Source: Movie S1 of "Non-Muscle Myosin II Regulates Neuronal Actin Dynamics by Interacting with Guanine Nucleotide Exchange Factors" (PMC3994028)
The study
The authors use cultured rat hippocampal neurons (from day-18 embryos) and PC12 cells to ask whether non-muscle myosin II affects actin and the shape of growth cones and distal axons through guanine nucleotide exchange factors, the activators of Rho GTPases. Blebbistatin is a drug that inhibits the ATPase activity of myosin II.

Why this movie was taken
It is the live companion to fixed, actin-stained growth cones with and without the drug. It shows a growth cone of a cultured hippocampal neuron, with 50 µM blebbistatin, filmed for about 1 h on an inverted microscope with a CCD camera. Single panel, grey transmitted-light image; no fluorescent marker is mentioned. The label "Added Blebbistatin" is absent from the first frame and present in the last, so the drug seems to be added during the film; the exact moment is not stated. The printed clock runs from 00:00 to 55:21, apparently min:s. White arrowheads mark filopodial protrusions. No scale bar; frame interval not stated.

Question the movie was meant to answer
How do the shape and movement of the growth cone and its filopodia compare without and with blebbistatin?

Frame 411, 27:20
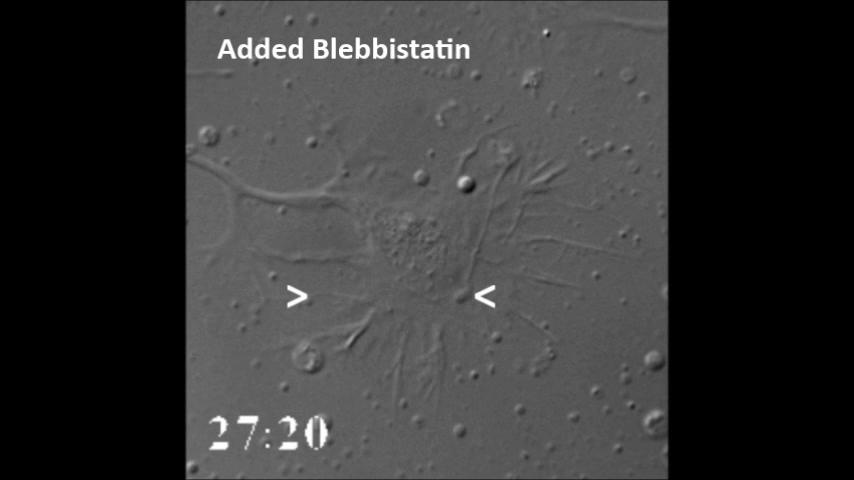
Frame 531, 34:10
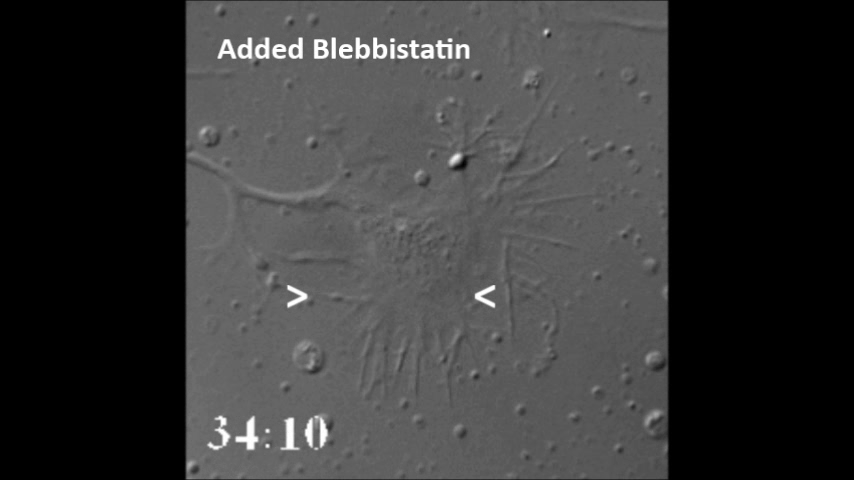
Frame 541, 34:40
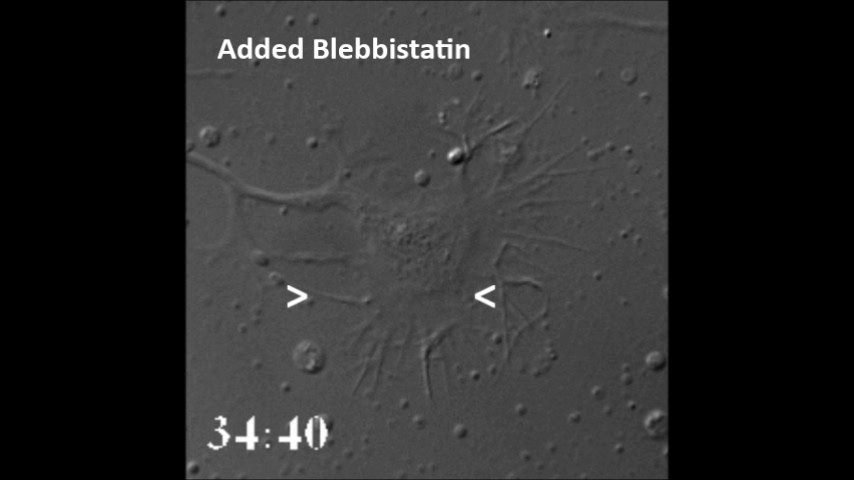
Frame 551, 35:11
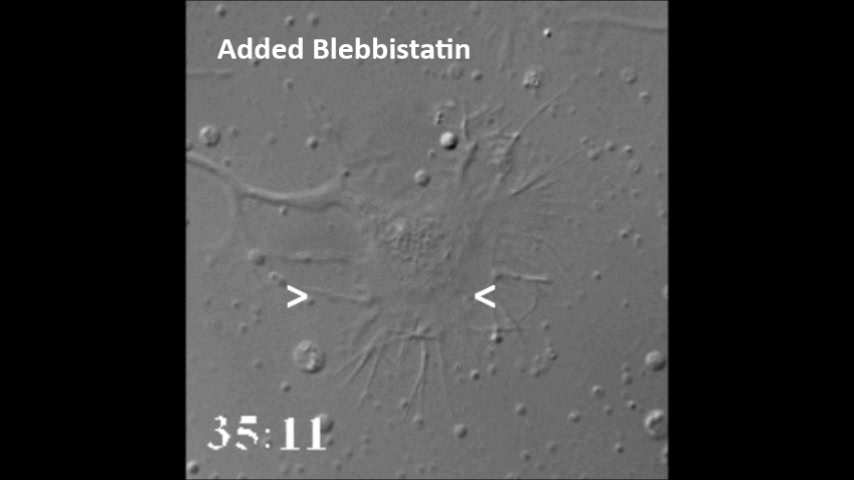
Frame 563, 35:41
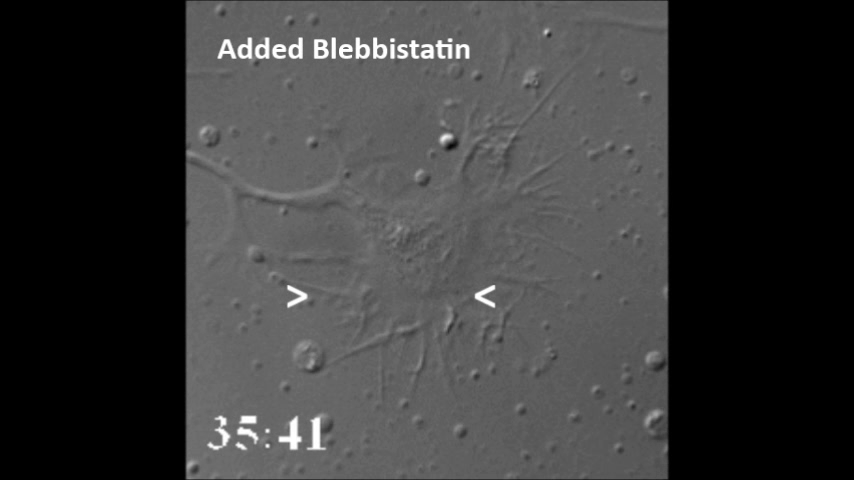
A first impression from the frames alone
A long-stationary refractile particle moves abruptly inward and then around the cone under blebbistatin. Seen: the particle barely moves for more than 20 minutes, although filopodia turn over around it. Thick bundles lie against it at 22:49. By 24:19 it sits much nearer the granular centre. It then shifts back and forth, looks elongated or doubled at 33:10, moves outward along the upper margin, and is absent by 37:11. Other adherent particles keep their places. Established: particles coupled to rearward actin flow are carried inward, and flow is only partly dependent on myosin II. Inference: filopodia may have captured and released it, followed by carriage on residual flow and then handover to outward-moving structures. This differs from smooth rearward flow because it has a long stall, a fast step and a reversal.

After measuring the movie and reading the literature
Debris leaves a nerve growth cone's edge, moving inward
In one film, three debris particles that had sat still at the edge of a single nerve growth cone came loose one after another and moved inward, probably pulled by the cone's finger-like filopodia, and the largest later moved outward and disappeared.

Two tests count against the simple story. If filopodial contact frees a particle, the surroundings should become busier just before it leaves; they did not for two of three particles. And the test against shared fluid drift rests on nine steps, too few to decide. Pulling, its engine and any role of the drug are therefore inferred.

What is seen is solid but small. A bright particle on the right edge of one hippocampal growth cone stays still to within about 0.8 px for 21 minutes. Between 22:49 and 24:19 it moves about 55 px inward in three successive images, far beyond landmark error. It then wanders beside the granular centre, steps outward at 31:40, overlaps new filopodia where a branch is forming, passes beyond the margin, looks unsharp at 36:41 and is gone at 37:11.

The first reader's statement that other adherent particles keep their places is wrong inside the cone. Two smaller neighbours made the same inward move earlier, from about 15 and 18 minutes, and reached a similar inner radius. So three of three tracked margin particles did this, in one cell. Of 18 particles examined in and around the cone, 15 stayed, and isolated debris elsewhere was static.

Capture and pulling by filopodia remains the best explanation, at about 60%. By eye, bundles lie against each particle around departure. The movers rank first, second and fourth of 18 in surrounding activity (p=0.0025, chosen after the fact), though particle 495 outranked one mover and stayed. That shows they sat in the busiest part of the cone, not what freed them. Spontaneous loosening with fluid motion (20%) and residual actin flow (15%) remain open.

All three moves follow the drug label, but chance alone would give this about half the time, and there is no drug-free film. Movie S2 keeps 39 of 42 static features and has no comparable particle within a filopodial fringe.

The source paper does not report it: text, Figs 1, 2, 3, 7 and S1 were opened. The nearest paper is PMC3749134, where hippocampal filopodia seal on beads and pull them on retraction. PMC3765355 shows stall and jump of beads, also in blebbistatin. PMC3791455 found retraction alone insufficient to lift bacteria. What remains new is modest: glass-bound debris leaving the margin of one blebbistatin-treated cone.

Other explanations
1. Carriage on residual retrograde actin flow, about 15%. For: inward direction, similar stopping radius. Against: stall of 14-22 min, stepwise motion, outward reversals. No scale bar, so speed cannot be compared with flow. Flow may well contribute once coupled.

2. Spontaneous loosening followed by fluid flow, rolling or jostling by floaters, about 20%. For: floaters pass close to the cone around these times; no rise in surrounding texture before S1 or S2 left; movers all on one side; P ends unsharp and lost; the S1-S2 correlation interval includes moderate positive values. Against: isolated debris elsewhere stays, departures are separate, stopping radii are similar, bundles seen at departure.

3. Tracking, drift, repeated-frame or focus artefact, under 3%. Fixed debris excludes drift. Repeated frames make the steps look more abrupt in playback; real duration within an interval is unknown.

4. A blebbistatin effect on release: cannot tell, and not exclusive of the above. 3 of 3 departures follow the label, but with departures uniform over 55 min that would happen with probability about 0.55. No drug-free film.

5. Uptake into the cell: not favoured for P (refractile, outside the margin, then lost). Not excluded for S1 and S2, whose fates after about 24 min are unclear.

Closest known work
Nearest, PMC3749134 (passages read): hippocampal and DRG growth cones. 'Often filopodia could seal on the silica bead, so that when they retracted they pulled the bead away from the optical trap', about 5 pN. Same: filopodium sticks to a particle and pulls on retraction. Differs: trapped beads, no blebbistatin result seen in the passages returned. Left as new: only that debris lying still on the glass came loose and moved inward, 3 particles in 1 blebbistatin-treated cone; pulling is inferred here, not measured.

PMC3765355 (passages read): Aplysia growth cones, apCAM beads; latency phase, stick-slip and jumps faster than flow; same basic behaviour in 50 uM blebbistatin with bead velocity halved. Same: stall then faster inward motion, same dose. Differs: ligand-coated beads and a trap.

PMC5299216 (passages read): beads on 3T3 lamellipodia still move rearward in 50 uM blebbistatin, slightly slower.

PMC3791455 (passages read): macrophages lift surface-bound E. coli by filopodial hook and lamellipodial shovel. It speaks partly against the simple reading: filopodium retraction alone did not lift bacteria off.

PMC2034605 (passages read): growth cones displace beads 2-3 um; the bead did not stay attached, which also speaks against easy capture; filopodia still exert pN forces in ML-7.

PMC8960877 (passages read): filopodia coil, shorten and pull beads.

PMC6689027 (abstract only, not opened): inhibiting myosin IIA affects force-dependent filopodial adhesion, a possible point against strong pulling under blebbistatin.

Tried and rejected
Contact-before-departure test: negative for S1 and S2, weakly positive for P; the measure is whole-ring texture, not specific contact. Fluid-drift correlation: too few steps to decide. Drug dependence from timing: uninformative. Free tracking of P jumped to fixed debris at (421,178) after 29:09 and was redone with that object masked. Unconstrained tracking of S1 and S2 swapped objects and was replaced by eye-guided positions. P matches at or after 36:41 are false and unused. No micrometre speeds: no objective or scale given. The 33:10 doublet (P plus S2, or P over a filopodial root) is unresolved.

